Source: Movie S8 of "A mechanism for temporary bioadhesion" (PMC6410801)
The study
The authors study how the small marine flatworm Macrostomum lignano repeatedly sticks to and lets go of surfaces in seawater. Its adhesive organs are in the tail and contain adhesive gland cells, releasing gland cells and modified epidermal (anchor) cells. They test how various proteins, surfaces and additions to the water affect attachment and release.

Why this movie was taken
It belongs to the tests of conditions that might interfere with attachment or release. Live M. lignano (cultures are of the inbred line DV1; no RNAi is mentioned here) are filmed in artificial seawater (ASW) containing 0.1% 1-phenoxy-2-propanol, a common muscle relaxant. There is no fluorescent marker; the worm appears pale yellowish on a black background. The film opens with a text card; the worm footage is a single panel. A white "<" is drawn on the picture at times; its meaning is not stated. Live movies were made with a Leica MZ16 F. Frame interval, playback speed and scale are not given, and many frames are repeats.

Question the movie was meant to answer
How do the worms move, and what happens to their attachment to and release from the substrate, in the presence of the muscle relaxant?

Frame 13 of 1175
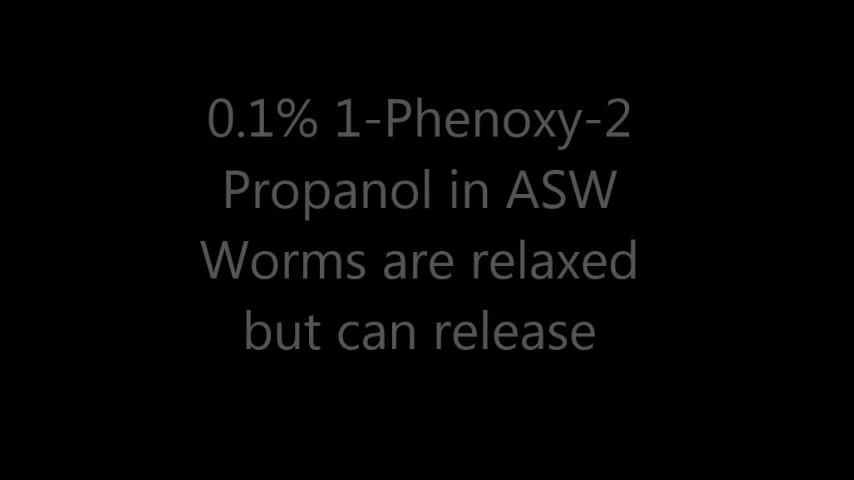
Macrostomum lignano holds on to surfaces with its tail plate, where, from other work, roughly 130 small adhesive organs lie in a horseshoe-shaped arc. In each organ, an adhesive gland cell and a releasing gland cell send necks through a modified epidermal anchor cell, whose reinforced microvilli carry the load into the body. The adhesive gland secretes two large proteins: Mlig-ap2 is thought to bind the substrate, while Mlig-ap1 links it to the anchor cell's glycocalyx. The releasing gland probably secretes something that weakens this bond, letting the worm detach within a fraction of a second and stick again. Ciliated epidermis drives gliding, whereas body-wall muscles bend, shorten and steer the animal.

The relaxant separates these contributions. If letting go depends on muscle peeling the tail away, relaxed worms should stay stuck; if secretion breaks the bond, they should still come free, with cilia perhaps supplying enough pull. Residual muscle activity would complicate that reading, so posture and contractions matter.

No worm is visible yet, so its present state cannot be judged. The opening card gives the treatment, 0.1% 1-phenoxy-2-propanol in seawater, and the authors' conclusion that worms are relaxed but can release, which the footage must still show.

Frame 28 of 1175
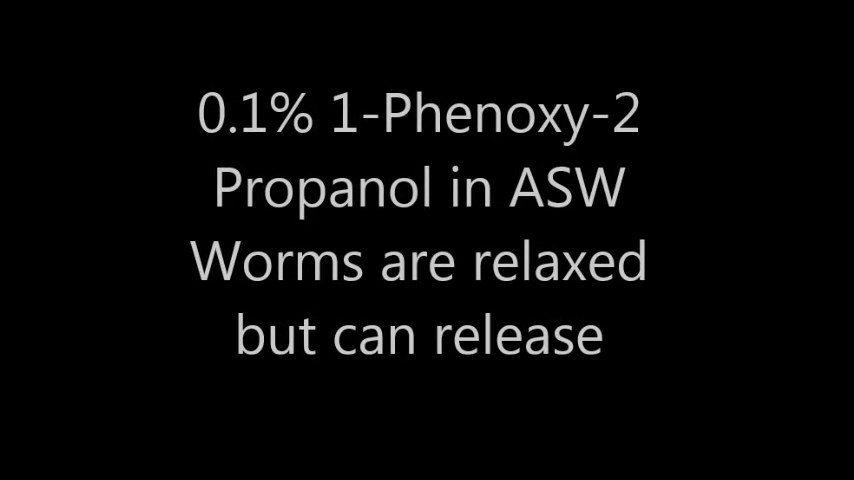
The worm's behaviour still cannot be judged, because only the title card is on screen and no animal has appeared; nothing about muscle tone, gliding or tail attachment has been tested yet. The card's wording, "relaxed but can release", remains the authors' conclusion.

For that claim to bear on the mechanism, the footage needs to show three things in the same animal: a body that has lost its normal bending and shortening, a tail plate that is truly anchored while the rest of the worm moves or is pulled, and then a tail that comes free without an obvious contraction. Even then, a relaxed-looking body would not prove that every muscle fibre in the tail plate is silent, so release under the drug would argue against a need for strong body-wall contraction more firmly than it would prove purely secretory release.

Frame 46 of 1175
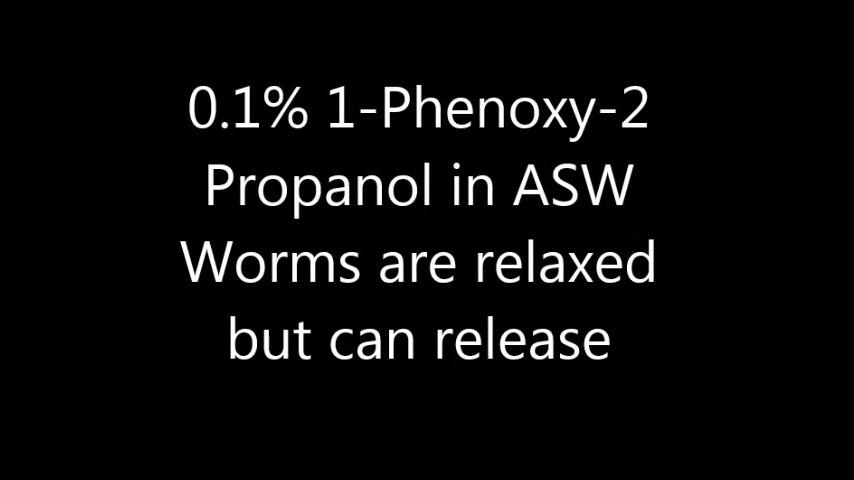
The worm's response to the relaxant remains unobserved, because the title card still fills the view and no animal has appeared; this interval neither supports nor weakens the idea that release works without strong muscle contraction.

One point to carry into the footage is that cilia and muscle should differ in their sensitivity to the drug. Ciliary beating runs on axonemal dynein rather than actin and myosin, so a muscle relaxant could plausibly leave gliding intact while bending and shortening fade. A worm that glides forward with a straight, slack body would fit that split, and its cilia would then supply a gentle, steady pull on an anchored tail plate. A worm that does not move at all would be harder to read, since an attached tail and an idle, unattached one could look alike.

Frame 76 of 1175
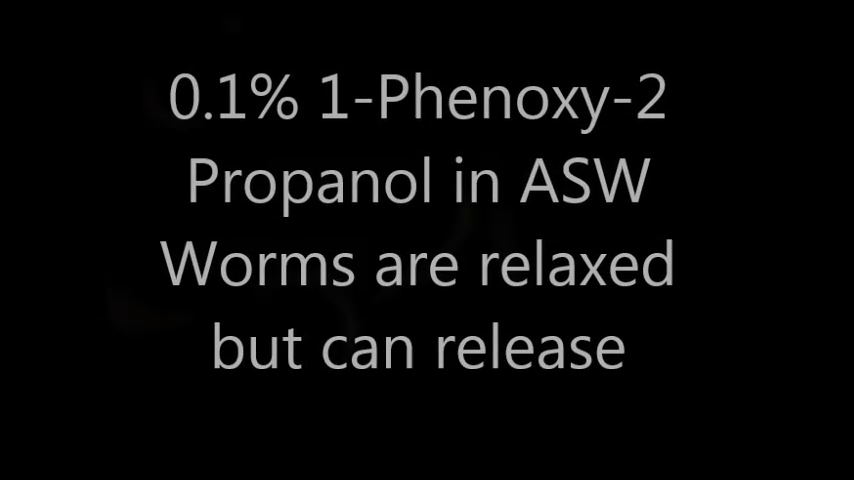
The worms are only just coming into view as the title card fades, so their muscle tone, gliding and attachment still cannot be read. Several faint, curved, elongated shapes show through the dimming text and are probably different *M. lignano* individuals, but heads and tail plates cannot be told apart, and their brightening comes from the fade, not from any movement.

If these are several animals, the test improves: worms sharing the same drugged seawater could be caught at different stages, some anchored by the tail plate and others already free. Curvature alone would not show that muscles are working, since a slack body can keep a passive bend. A bend that deepens, reverses or travels along the body would point to remaining contraction, whereas a fixed curve carried along unchanged would fit cilia moving a relaxed animal.

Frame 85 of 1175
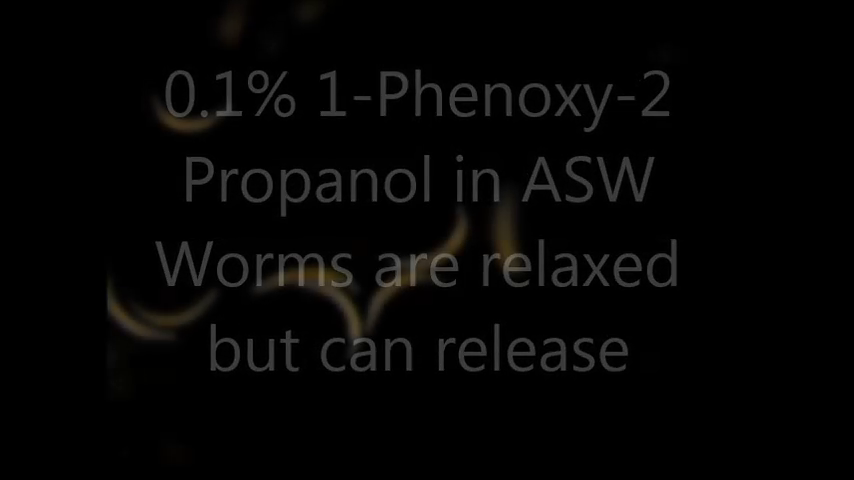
Several *M. lignano* individuals can now be made out, which supports the earlier guess that the test includes more than one animal. Most are long and bent into smooth, single C-shaped arcs, with no sign of the short, thick outline of a strongly contracted worm. That posture fits lowered muscle tone. A gentle arc could also come from residual, one-sided tension in the longitudinal muscles, so shape alone cannot confirm relaxation.

Two worms have one end close together. They could be anchored by their tail plates at neighbouring spots, or simply lying against each other, since heads and tails still cannot be told apart.

The worms are not paralysed: beneath the fading title, the one lying apart from the group already slides along its own arc by roughly a tenth of a body length, without a visible change of bend. That fits ciliary gliding by a relaxed animal, though the title hides parts of the bodies and so short a stretch cannot exclude drift in the water. No tail plate can yet be seen holding or letting go.

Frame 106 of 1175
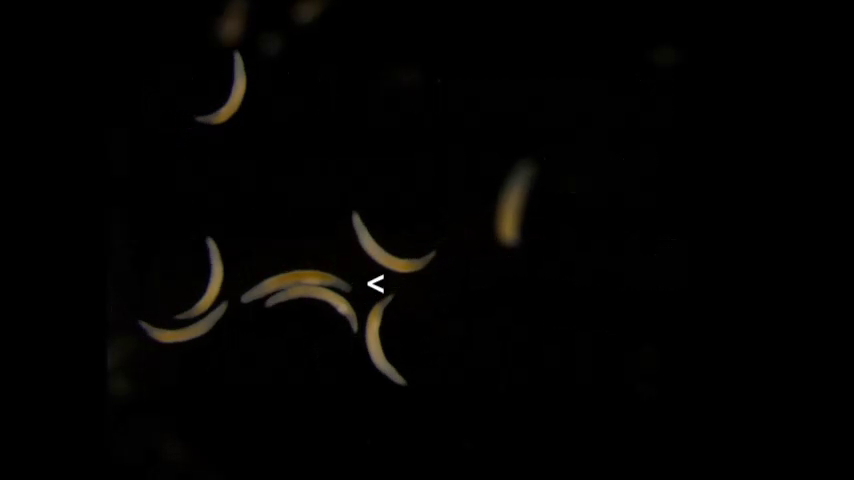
The relaxed worms are not paralysed. Most glide along their own curves and turn as they go, covering about a third of a body length or more while keeping nearly the same C-shaped arc, and no bend travels or reverses. This fits ciliary propulsion of a body with a fixed bend: a curved animal pushed along its own axis should circle rather than advance straight. Sustained one-sided muscle tension plus cilia remains possible, as does some drift in the water.

The upper worm of the overlapping pair, beside the "<", is the exception. It barely shifts while its neighbours swing round, so its tail plate may be holding it, probably at the end nearest the mark. Its partner turns slightly and slides along it, which suggests that they are not glued together.

The V-shaped contact I raised earlier as possible neighbouring anchorage was probably chance crowding, because those worms moved apart as they turned. That separation is not evidence of adhesive release.

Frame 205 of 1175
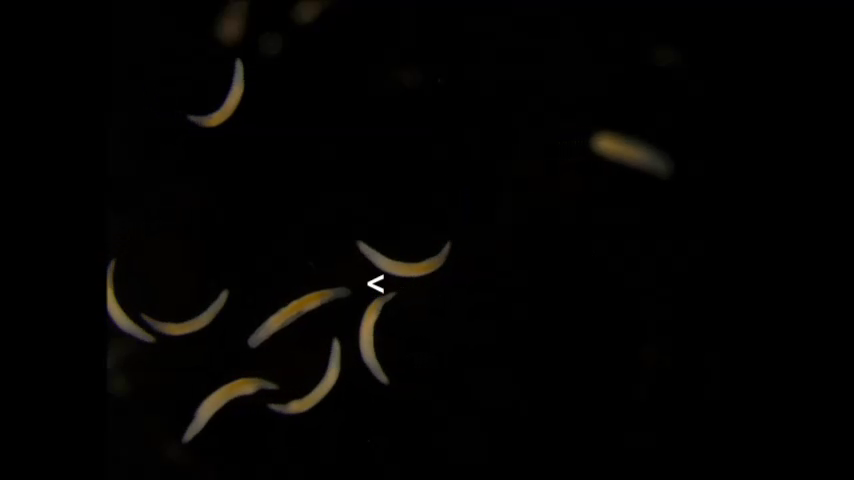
The relaxed worm beside the "<" is held by one end, almost certainly its tail plate. That end stays fixed at the mark while the free end sweeps slowly through roughly 20–30°, like a boat on a mooring. Neighbours brush the free end early on, but the sweep continues at the same slow rate after they leave, so cilia probably drive it. The body also looks straighter. Ciliary thrust pulling slack tissue against the anchor could do this, but the gut shifts toward the middle of the outline, so the worm has probably also rolled, turning part of its bend toward our line of sight. Adhesion therefore appears to hold under the relaxant; release has not yet been shown.

The unattached worms are effectively free-swimming controls. They keep their arcs and travel around loops, some completing about one turn. Neighbours circle in opposite directions, which argues against a shared water current and fits ciliary propulsion of bodies with fixed bends. The drug seems to have removed most steering while sparing cilia, although steady one-sided muscle tone could still contribute to the curvature.

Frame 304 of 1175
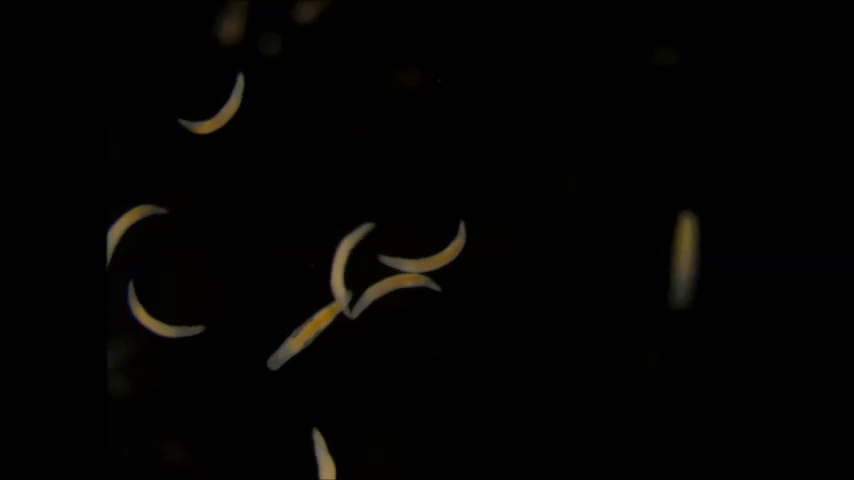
The tail plate of the worm at the "<" still holds under sustained load, so release has not yet occurred. Its tail tip stays at the same spot while the free head end swings another 15–20°. A neighbour swims head-first into the body just in front of the plate, presses there for a while, and then slides right across it without dislodging it. The tethered body kinks at the point of contact and straightens again once the neighbour passes over, so the slack tissue was probably bent at least partly by that push, while the adhesive bond stayed put.

The tethered worm then looks straight, with its gut running symmetrically down the middle. It has probably finished rolling, so that any remaining bend points along our line of sight.

Two free worms complete roughly full circles in opposite directions, each keeping its arc. This strengthens the case for ciliary propulsion with little muscular steering, and suggests that the tethered worm's cilia are probably still pushing against its anchor.

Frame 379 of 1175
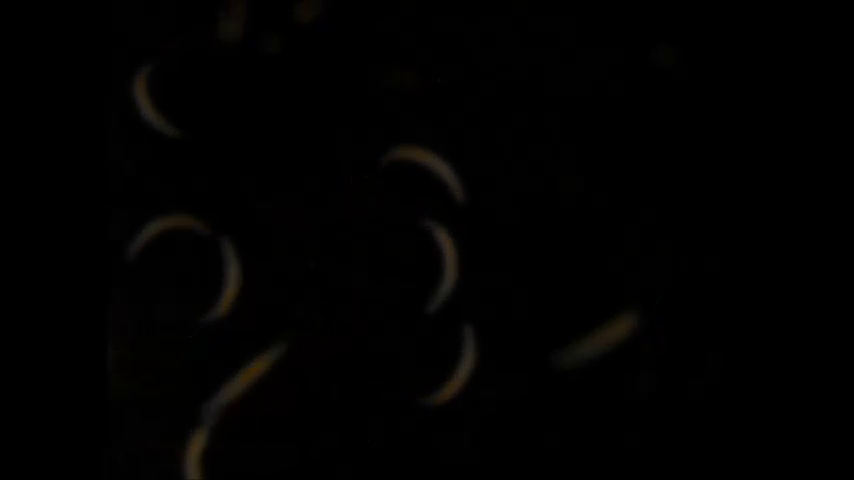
The relaxed worm now lets go, meeting the key test. Its tail tip holds the same spot through most of the interval, then comes free just after the "release" label appears. The worm moves off head-first along its own axis, its tail following by roughly 60% of a body length. The neighbour crossing its tail had already left, so a collision probably did not trigger release.

No shortening, sharp bend or peeling of the tail is visible beforehand: the body keeps its length up to release and becomes only about 4% shorter afterwards, perhaps elastic recoil as the tether stops resisting ciliary pull, or a change of tilt. This fits a secretion from the releasing gland loosening Mlig-ap1 from the anchor-cell glycocalyx, as has been proposed (PMC9229212), while cilia carry the worm away. Secretion is unseen, though, and small tail-plate contractions or gradual bond failure under pull remain possible.

The freed worm travels nearly straight while others keep circling in their arcs, consistent with its bend being turned toward our line of sight. The final dimming is an editing fade.

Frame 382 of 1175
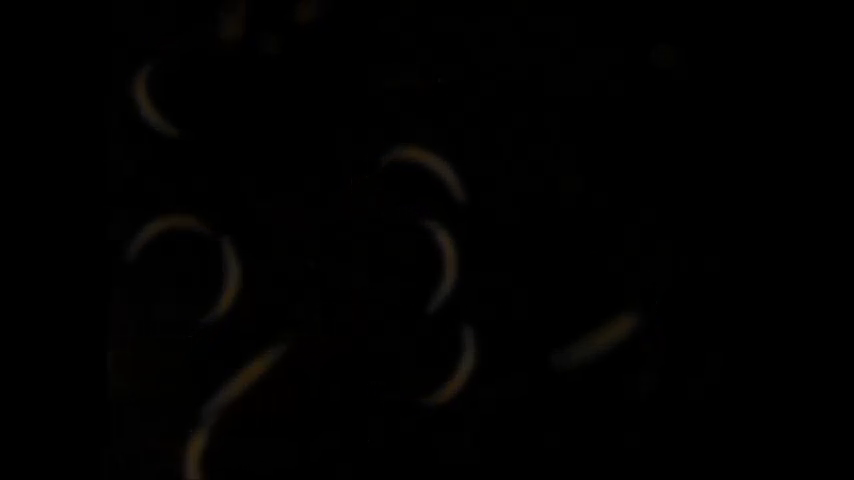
The worms do not visibly change over these few frames. The circling animals keep the same arcs and positions, and the straighter ones neither bend nor shorten as the picture fades. The interval is too short, and possibly a held image, for this stillness to suggest that cilia have stopped or that any tail plate has re-attached.

The evidence so far therefore rests on one worm that stayed anchored under the relaxant and then came free without an obvious body contraction. That argues against strong body-wall bending being needed for release. It does not show whether the releasing gland fired, nor whether the tail plate could stick again, which a later clip would need to show. Repeated releases in other animals would also make a chance failure of the bond under ciliary pull less likely.

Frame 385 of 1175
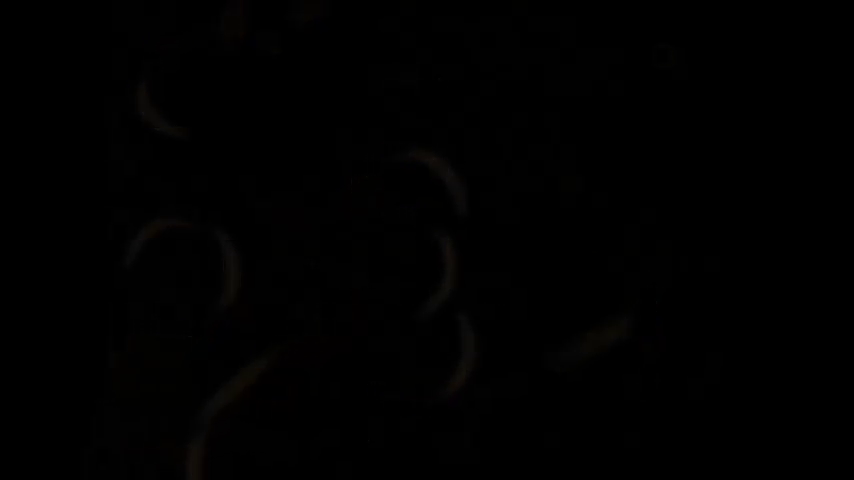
The relaxed worms are still swimming as the clip fades, so their ciliary drive persists after the filmed release. Several curved animals slide a short way along their own arcs and turn by roughly 13°, with both ends shifting in the same sense; dimming that merely hid their faint tips would not do this. They keep nearly the same bend, and neighbours circle in opposite directions, again fitting ciliary thrust with little active steering rather than a shared current.

Their pace matches that before the fade, so the stillness in the last note was most likely a repeated picture and not a pause in swimming. The straighter worms shift too little for me to separate movement from loss of light. No tail plate visibly attaches or lets go, so re-attachment under the relaxant remains untested here.

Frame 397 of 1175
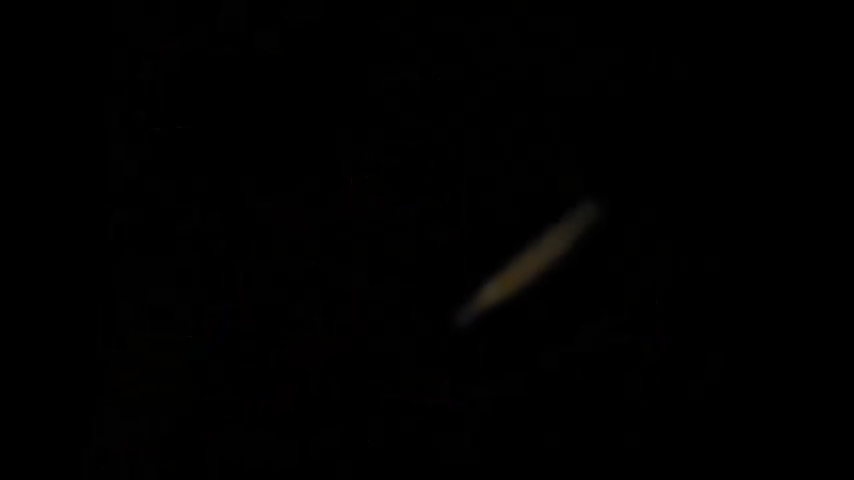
A new clip opens on a single *M. lignano* that lies long, slender and nearly straight, which fits lowered muscle tone because a strongly contracted worm would be short and thick. Straightness alone does not exclude muscle activity, and a bend turned toward our line of sight would be hidden, as probably happened with the tethered worm earlier.

The yellowish middle of the body is probably the gut, its colour likely coming from the diatoms these worms are fed. The paler ends would then be the gut-free head and the tail, but which is which is not yet clear.

The cut breaks continuity, so this may be a different animal at higher magnification, and the disappearance of the circling worms says nothing about their behaviour. Whether its tail plate is anchored cannot be judged until one end stays fixed while the rest moves. If so, this clip could provide the repeat release the first lacked.

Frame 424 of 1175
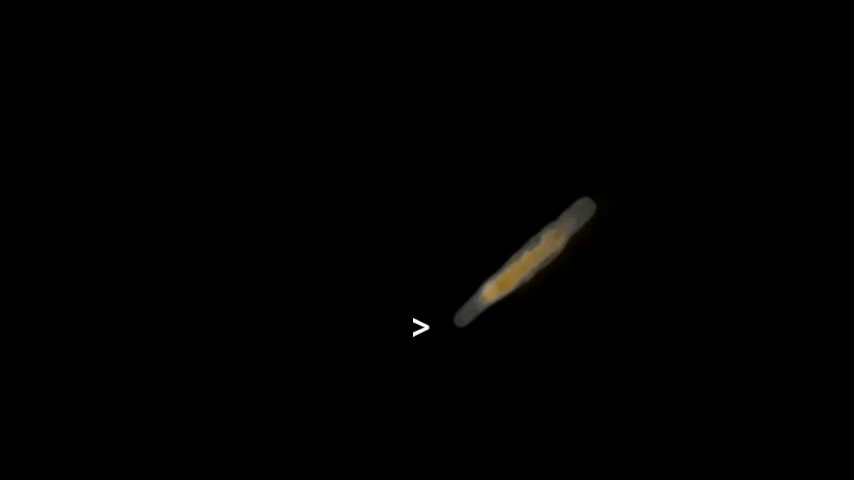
The worm holds its position and its long, slender posture, with neither end shifting and no bend or shortening as the clip brightens. If its cilia are beating, as they seemed to be in the free worms of the first clip, staying put would fit a tail plate that is anchored. The interval is short and could include a held picture, though, so this is not yet evidence of attachment.

The ">" has appeared beside one pale end. In the first clip the mark sat at the anchored tail, so this end is probably the tail plate and the broader, rounded far end the head. The filled gut now shows clearly between them with an uneven edge, and the whitish patch just in front of the presumed tail may be reproductive tissue or an egg, which would agree with that orientation. The test will be whether this end stays fixed while the head swings.

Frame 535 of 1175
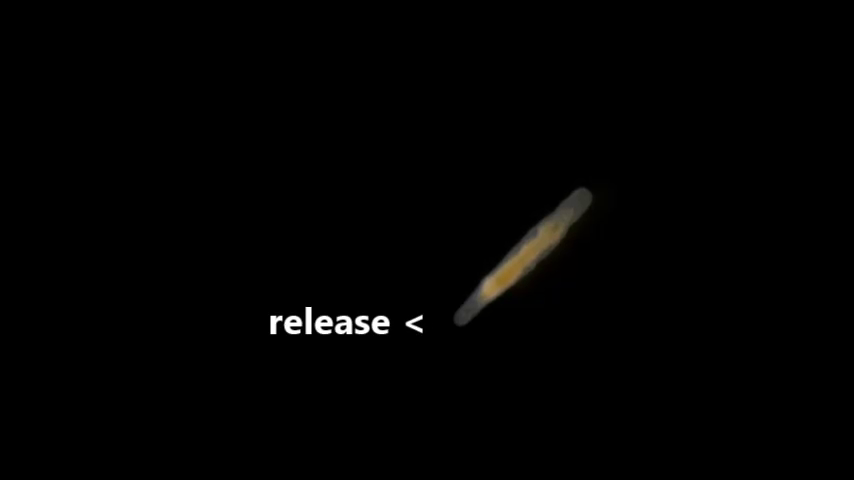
The relaxed worm is anchored by its tail plate, which gives this clip the attachment evidence it lacked. The tail tip beside the mark stays at one spot while the head end swings slowly and steadily by about 3°, in one direction. The pivot at the marked end supports the tail–head orientation I proposed, and the swing makes a held image unlikely.

The body turns as a nearly straight unit and neither shortens nor bends. Cilia probably push it slightly off axis, so the adhesive bond carries a gentle pull along the body, though slow drift of the water could also move the head this little.

Release itself is not yet visible: although "release" now appears, the tail tip has not left its spot. The label probably marks the onset of letting go. No contraction precedes it so far, but any releasing-gland secretion would be invisible here, and the decisive step is whether the tail now follows the head.

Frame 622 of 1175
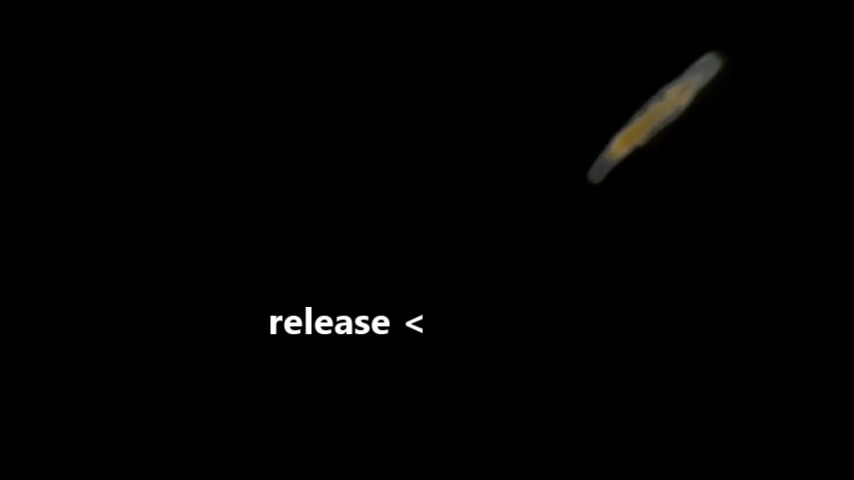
The second worm completes its release, so the movie now shows two separate attach-and-let-go episodes under the relaxant, and a chance bond failure is a less likely explanation. Its tail plate barely moves at first, then leaves its spot cleanly. The whole animal glides head-first, quickly reaching a nearly steady pace and travelling about one body length with no further hold-up at the tail. As I suspected, the "release" label came just before visible departure.

No strong shortening or tail-peeling bend precedes detachment. The body becomes only a few per cent shorter as it comes free, which could be elastic recoil once the tether no longer resists ciliary pull, or simply a change in tilt. The even gliding of an almost rigid, only slightly arched body fits cilia propelling a relaxed worm. The abrupt loss of hold fits releasing-gland secretion breaking the adhesive bond, but the secretion is unseen, and small muscle contractions within the tail plate remain possible.

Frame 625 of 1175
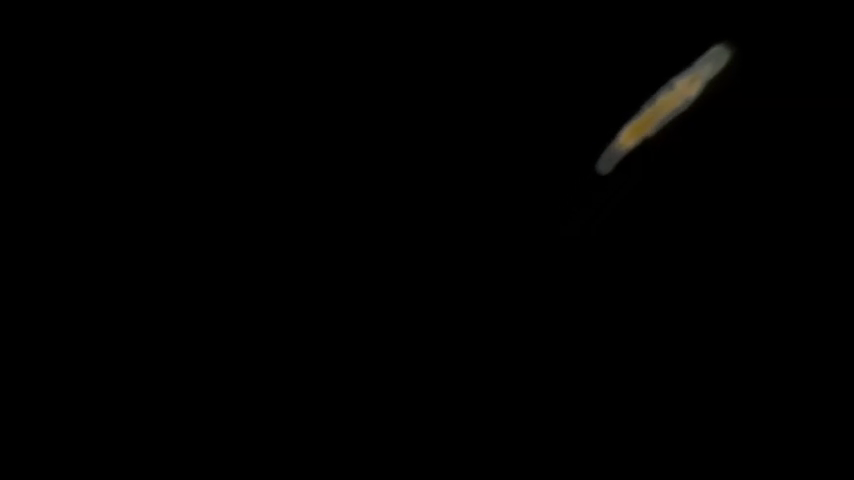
The freed worm keeps gliding head-first, and its head and tail advance by the same small distance, about 6–7% of a body length, along the line of the body. Because the tail keeps pace with the head, the tail plate is carrying no noticeable load, so it has neither stayed tethered nor caught on the surface again since letting go.

The body holds its slight arch, with no bend, wave or shortening accompanying the advance. That again fits ciliary beating as the engine, with little help from body-wall muscle, although a movement this brief could not rule out weak muscle tone. The "release" mark has gone, which is an edit and not a new step in detachment. Nothing here adds to the evidence on how the bond was broken, and whether the relaxed tail plate can stick a second time is still untested.

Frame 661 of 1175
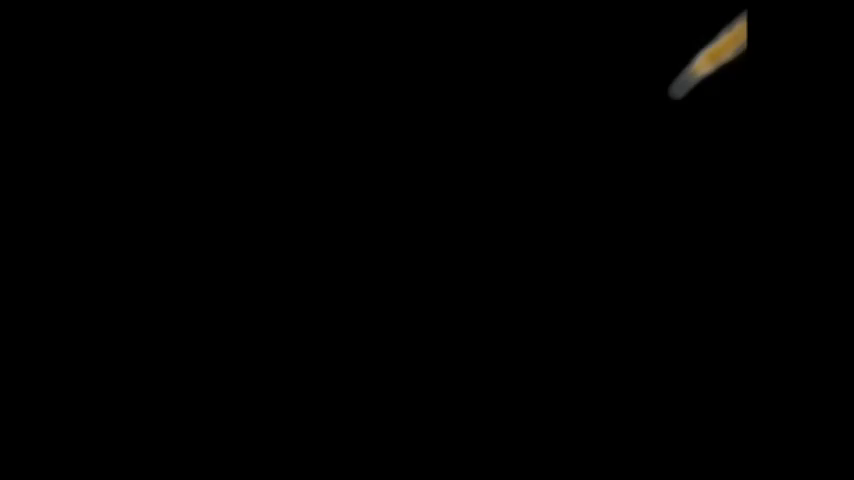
The freed worm glides on head-first at a nearly steady pace, its tail plate advancing about 60% of a body length over the interval without a stall or jerk. Even a brief re-attachment should have held the tail back, so the plate probably stays unstuck, though nothing here shows whether it could stick again under the relaxant.

Steady thrust, with no wave or alternate bending in the part of the body still visible, fits continuous ciliary beating better than rhythmic body-wall contraction. The worm also follows an almost straight course along its body axis. That agrees with the circling worms of the first clip, where a strong fixed bend went with a looping path: here the bend is slight, so the same ciliary push sends the animal nearly straight.

The head leaves the field early on, so the worm's apparent shortening is not contraction, and any steering or bending at the head can no longer be judged.

